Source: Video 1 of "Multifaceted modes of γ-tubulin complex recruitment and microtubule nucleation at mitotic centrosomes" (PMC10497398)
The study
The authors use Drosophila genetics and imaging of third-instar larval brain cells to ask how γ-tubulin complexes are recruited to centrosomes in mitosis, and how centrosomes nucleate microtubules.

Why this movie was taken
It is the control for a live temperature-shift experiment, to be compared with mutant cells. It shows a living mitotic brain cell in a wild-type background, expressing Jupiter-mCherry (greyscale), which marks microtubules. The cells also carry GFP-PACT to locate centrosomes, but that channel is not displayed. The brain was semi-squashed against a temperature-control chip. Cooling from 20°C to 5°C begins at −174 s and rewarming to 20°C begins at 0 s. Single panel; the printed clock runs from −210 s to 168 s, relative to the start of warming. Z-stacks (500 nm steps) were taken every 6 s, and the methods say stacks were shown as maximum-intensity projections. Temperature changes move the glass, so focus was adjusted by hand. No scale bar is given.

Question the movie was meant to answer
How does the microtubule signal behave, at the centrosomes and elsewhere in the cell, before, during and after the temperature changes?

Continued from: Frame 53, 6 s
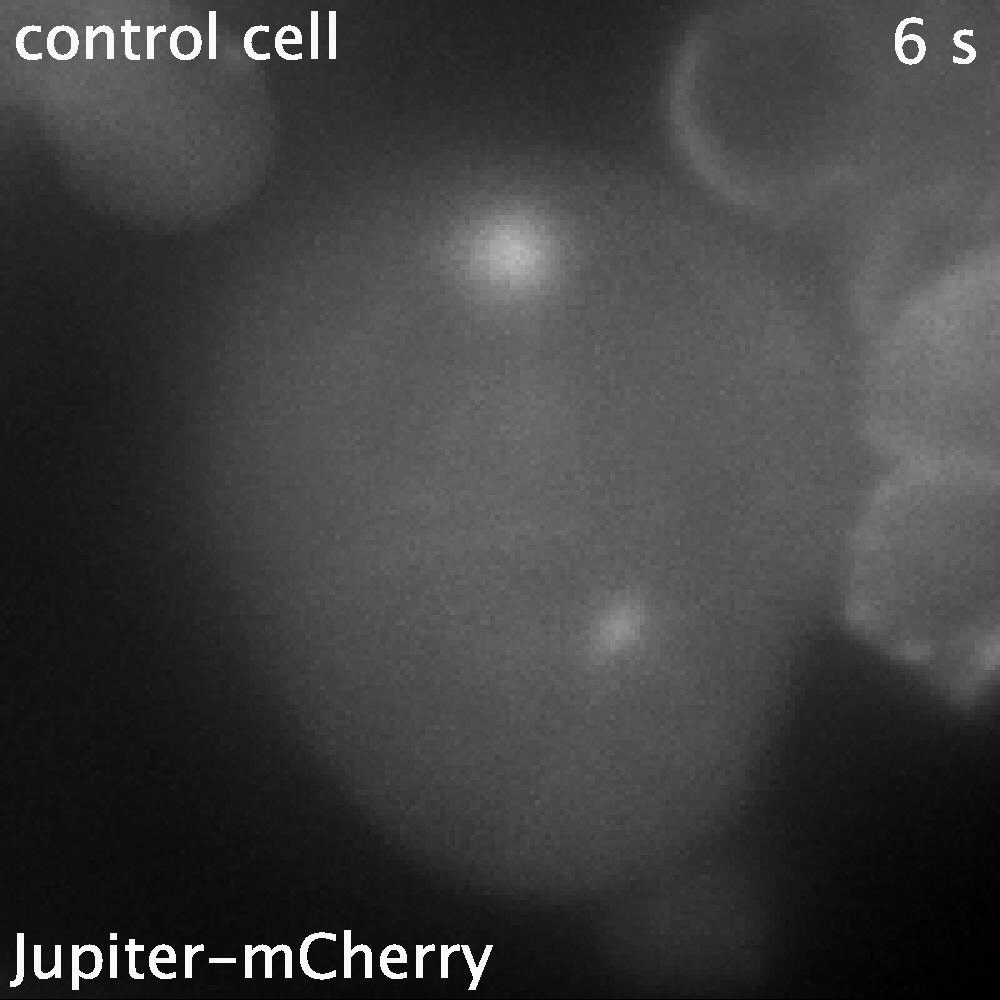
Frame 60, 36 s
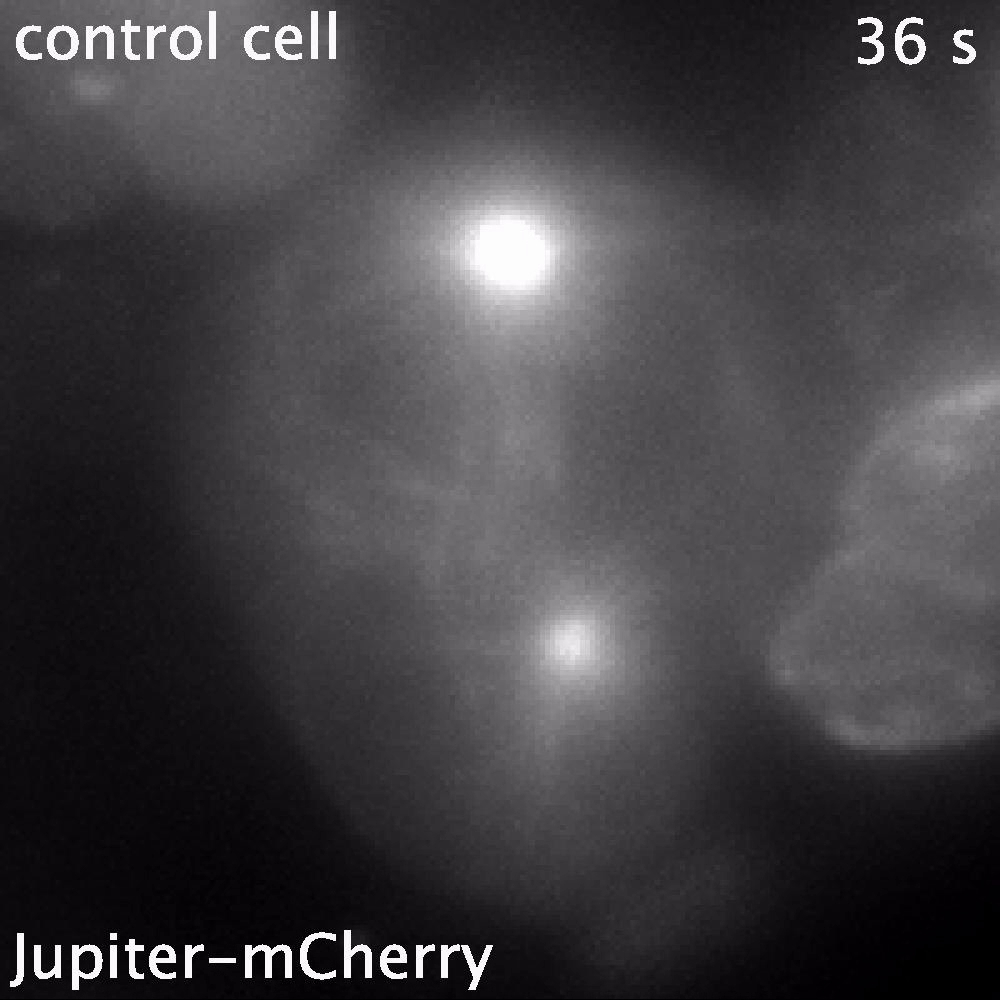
The centrosomes are growing their foci into dense asters, and the sparse microtubules of the spindle region are thickening into visible fibres. Both asters are already brighter at 12 s. The stronger one then brightens steeply, saturates the display by 18 s and keeps spreading, while the weaker gains more gradually. Much of the cytoplasm darkens as they grow, as expected if Jupiter-mCherry leaves the soluble pool to bind new polymer.

The faint patches between the poles strengthen from 18 s and become streaks by 30–36 s, with arcs along the flanks and a diffuse brush from the weaker aster toward its nearer cortex. The centrosomes hold far more polymer than this region throughout, so they are the main early sites, though not the only ones. The central fibres could form around chromatin, branch from existing microtubules or grow in from the asters; in fly S2 cells, kinetochore-associated microtubules are clear 30 s after rewarming [PMC9323100]. Without labelled chromosomes or resolved microtubule ends, their origin here is open.

The asters remain unequal, which fits different nucleating capacity, although depth still contributes uncertainty. A bipolar arrangement is returning, but the thick pole-to-pole bundles have not.

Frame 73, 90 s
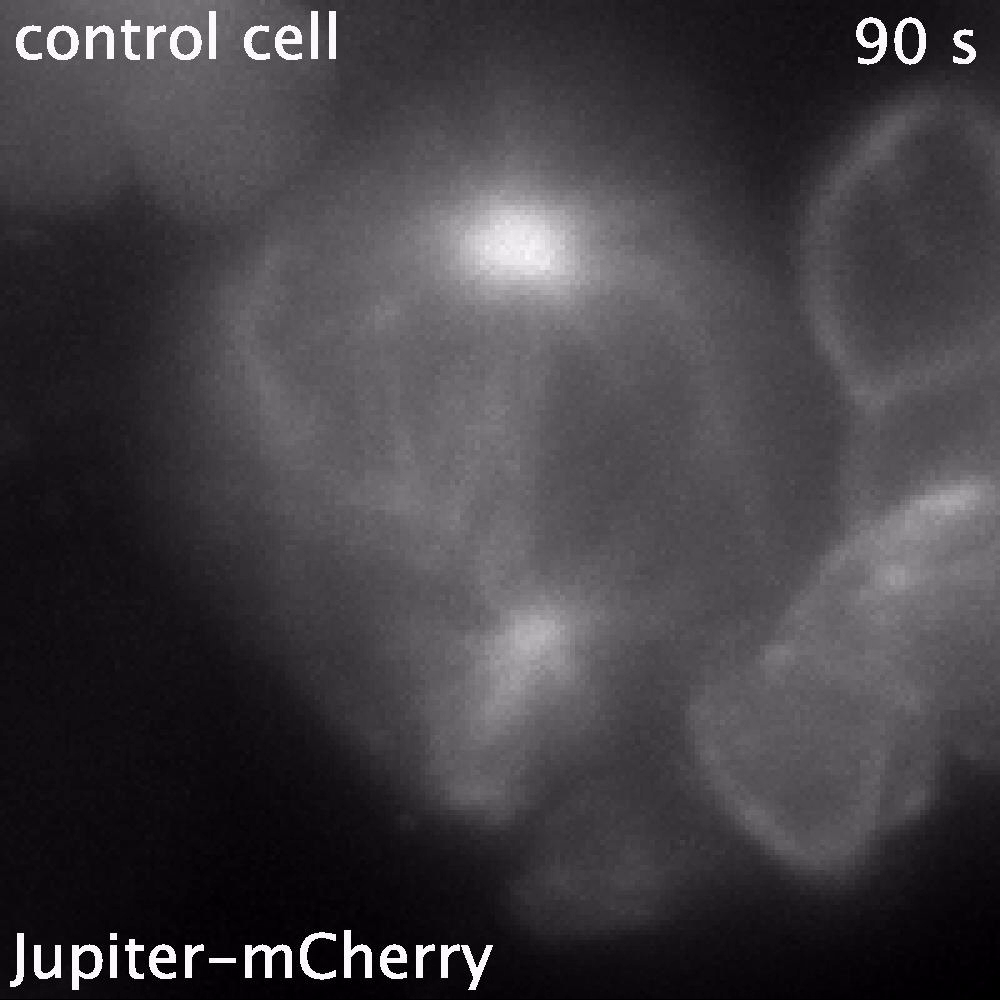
The mitotic cell is turning its two compact asters into a spindle-like array, as microtubules lengthen and spread away from the centrosomes. After a brief blur at 42 s, Jupiter-mCherry shows more and clearer fibres between the poles by 48 s, and arcs that strengthen along both flanks through 54–72 s. The weaker aster stretches into a brush that reaches its nearer cortex by about 66–72 s. The cell end there narrows again, perhaps because astral microtubules are once more engaging or pressing on it, although neighbouring cells shift closer in the same frames and the focal plane is drifting.

Meanwhile the stronger focus loses its saturated core, and the weaker one fades from its 36–48 s peak and becomes less compact. Probably the initial crowd of short centrosomal microtubules is giving way to fewer or longer ones that share the limited tubulin and Jupiter pool. Refocusing contributes, but would not readily create the ordered fibres at the same time.

Pole spacing hardly changes, so this is mainly polymer redistribution. The central bundles remain thinner than before cooling, and their origin is still unresolved.

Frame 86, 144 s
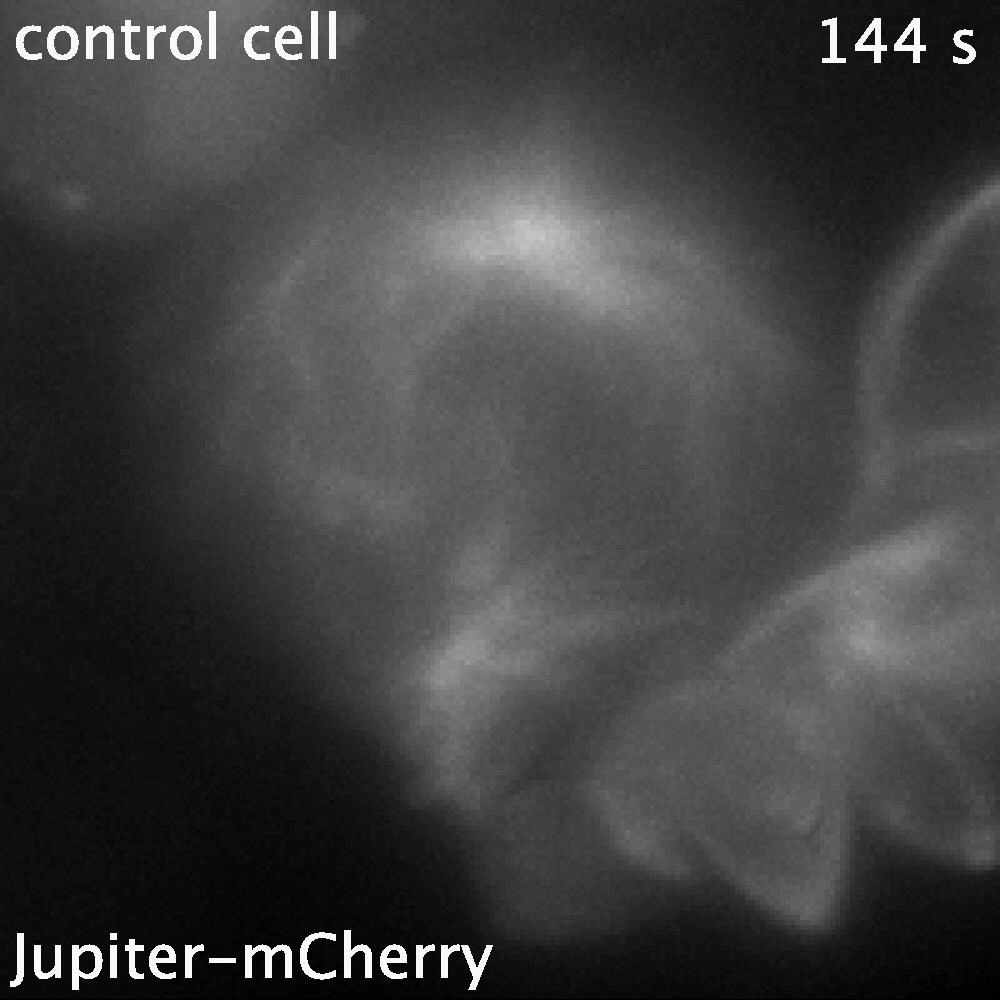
The mitotic cell continues to shift polymer from compact centrosomal asters into longer spindle and astral microtubules. The stronger pole's focus dims steadily until about 126 s and then roughly holds, flattening into a cap whose fibres sweep down both flanks around a darker core. The flank fibres recall those before cooling, but the core is emptier. The weaker aster splays over the same period, sending fibres toward its nearer cortex and, most clearly by 138–144 s, sideways toward the neighbouring cells.

This is consistent with the early burst of short microtubules giving way to longer ones as growth, turnover and nucleation approach a new balance, with motors and crosslinkers probably helping to arrange them. The neighbours' cross-sections drift too, so refocusing probably accounts for some of the dimming, the fainter central streaks and the weaker pole's apparent shift; the fibres' new arrangement is stronger evidence than the loss of brightness.

Recovery looks incomplete: both poles are active, but thick pole-to-pole bundles are not evident. No anaphase-like elongation is visible, so the cell is probably still rebuilding its metaphase spindle.

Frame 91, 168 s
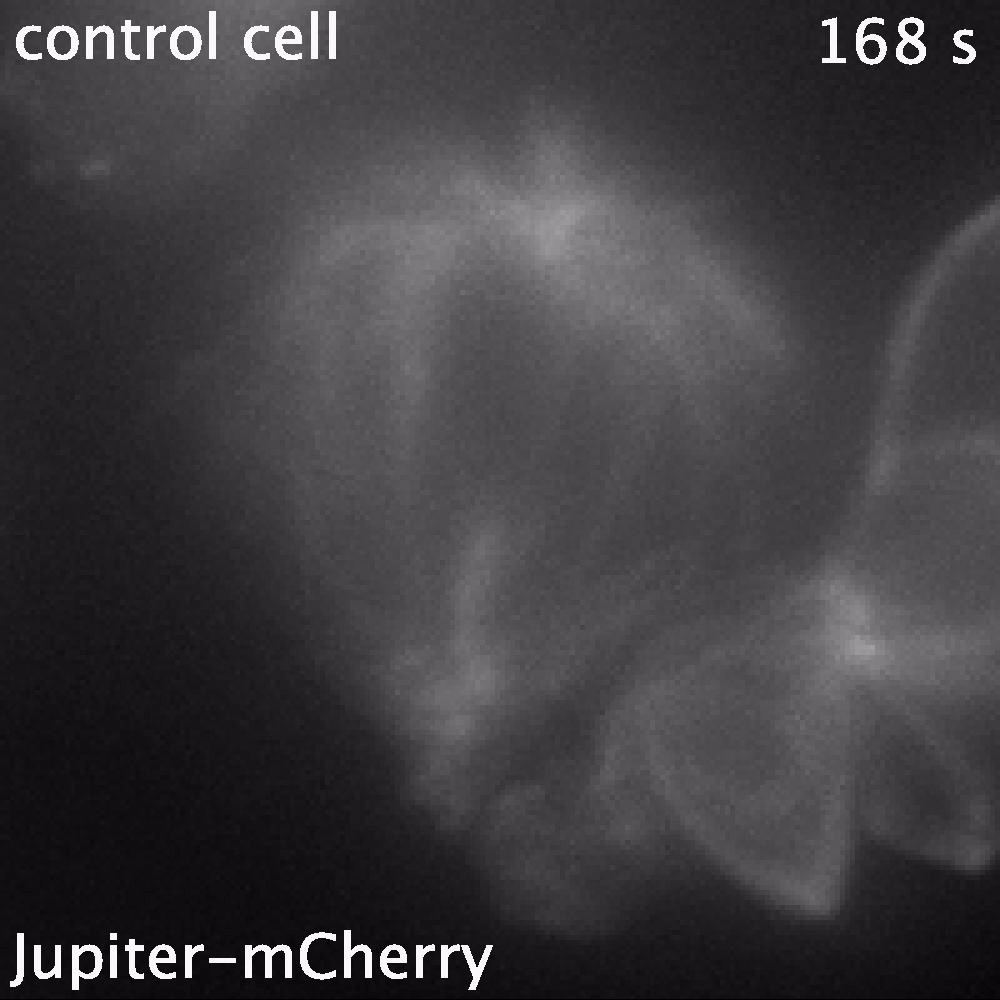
The mitotic cell holds a nearly steady bipolar array from 144 to 162 s, suggesting that microtubule growth and loss are again close to balance at 20°C. The stronger pole keeps its bright cap with fibres curving down both flanks, and the weaker pole keeps its brush toward the cortex and cell interior.

At 168 s the array looks different within a single 6 s step, but the neighbouring interphase cells change cross-section at the same moment, so this is mainly a new focal plane. The sudden flattening of the stronger cap there should not be read as polymer loss. The new plane shows astral fibres reaching past the stronger pole toward its cortex, straighter fibres along the flanks, and a short bundle running inward from the weaker pole.

Within three minutes of warming, the control cell has rebuilt two active poles and a spindle-like array, with the centrosomes as the dominant early sites of assembly. Thick pole-to-pole bundles like those before cooling are still not evident, and there is no anaphase-like separation.

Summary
This mitotic brain cell, probably a neuroblast near metaphase, maintains its spindle by balancing microtubule growth and loss. At 20°C (−210 to −174 s), Jupiter-mCherry marks pole-to-pole bundles and asters, with one pole stronger. Cooling tips the balance toward depolymerisation: loss is visible by −156 s, steepest between about −156 and −132 s, and nearly complete by −108 s, while the shrinking spindle draws its poles inward. A patch at the stronger pole fades to a faint haze, and the cell plateaus with Jupiter-mCherry almost even, only slightly enriched where the spindle was. Interphase neighbours keep bright rims.

Within about 6 s of the switch to warming, both centrosomes form compact foci, presumably because nucleating complexes persisted and soluble tubulin was plentiful. Much fainter streaks already lie between them. The stronger focus saturates the display by 18 s, and central and flank fibres become distinct by 30–54 s. A spindle-like array is present by 144–162 s. Thick pole-to-pole bundles are not evident by 168 s, and no anaphase is seen.

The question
The movie answers this clearly for the sequence of events, but only partly for amounts and origins. Before cooling, signal is strong at the poles and along spindle fibres (−210, −174 s). During cooling, fibres fade and only a weak polar patch lingers (−156, −108 s), leaving nearly even cytoplasm (−6, 0 s). After warming, signal returns overwhelmingly at both centrosomes (6 s) and becomes intense there (36 s). Faint signal between the poles is detectable from 6 s, strengthens from 18 s, and spreads into longer fibres (30–168 s). The first 6 s step cannot show whether centrosomes started earlier or simply made far more polymer. Focus shifts, especially at 0 and 168 s, limit intensity comparisons. Unlabelled chromosomes leave the origin of the central fibres unresolved, and one cell cannot show variability.

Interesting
First, the centrosomes overshoot. At 36 s the weaker one peaks nearly twice as far above the cytoplasm as before cooling; the stronger one saturates a much larger area, although clipping hides its true height. Both then dim. Abundant free tubulin, or nucleating complexes accumulated in the cold, could cause this. I am fairly confident of the rise, less so of the decline, because focus shifted. Measuring γ-tubulin-GFP and Jupiter together in full volumes, across many cells, would test it.

Second, the former spindle region stays a few per cent brighter, with a sharp edge, through the cold. An endoplasmic reticulum envelope surrounds neuroblast spindles [PMC4554919], and free tubulin gathers in the nuclear region of colchicine-treated fly embryos [PMC4114980], so a compartment enriched in tubulin and Jupiter may outlast the microtubules and favour regrowth there. The feature is weak but persistent; its cause is a guess. Labelled tubulin with an inert dye and a membrane marker would test it.

Third, the poles appear about a third closer together early in regrowth (6–36 s) than before cooling, and the inward drift starts as the spindle fades. Microtubules may hold the centrosomes apart and shape the cell. I am moderately confident, since tilt could shorten the apparent distance. Tracking GFP-PACT in three dimensions, with astral microtubules cut by laser as a comparison, would test it.

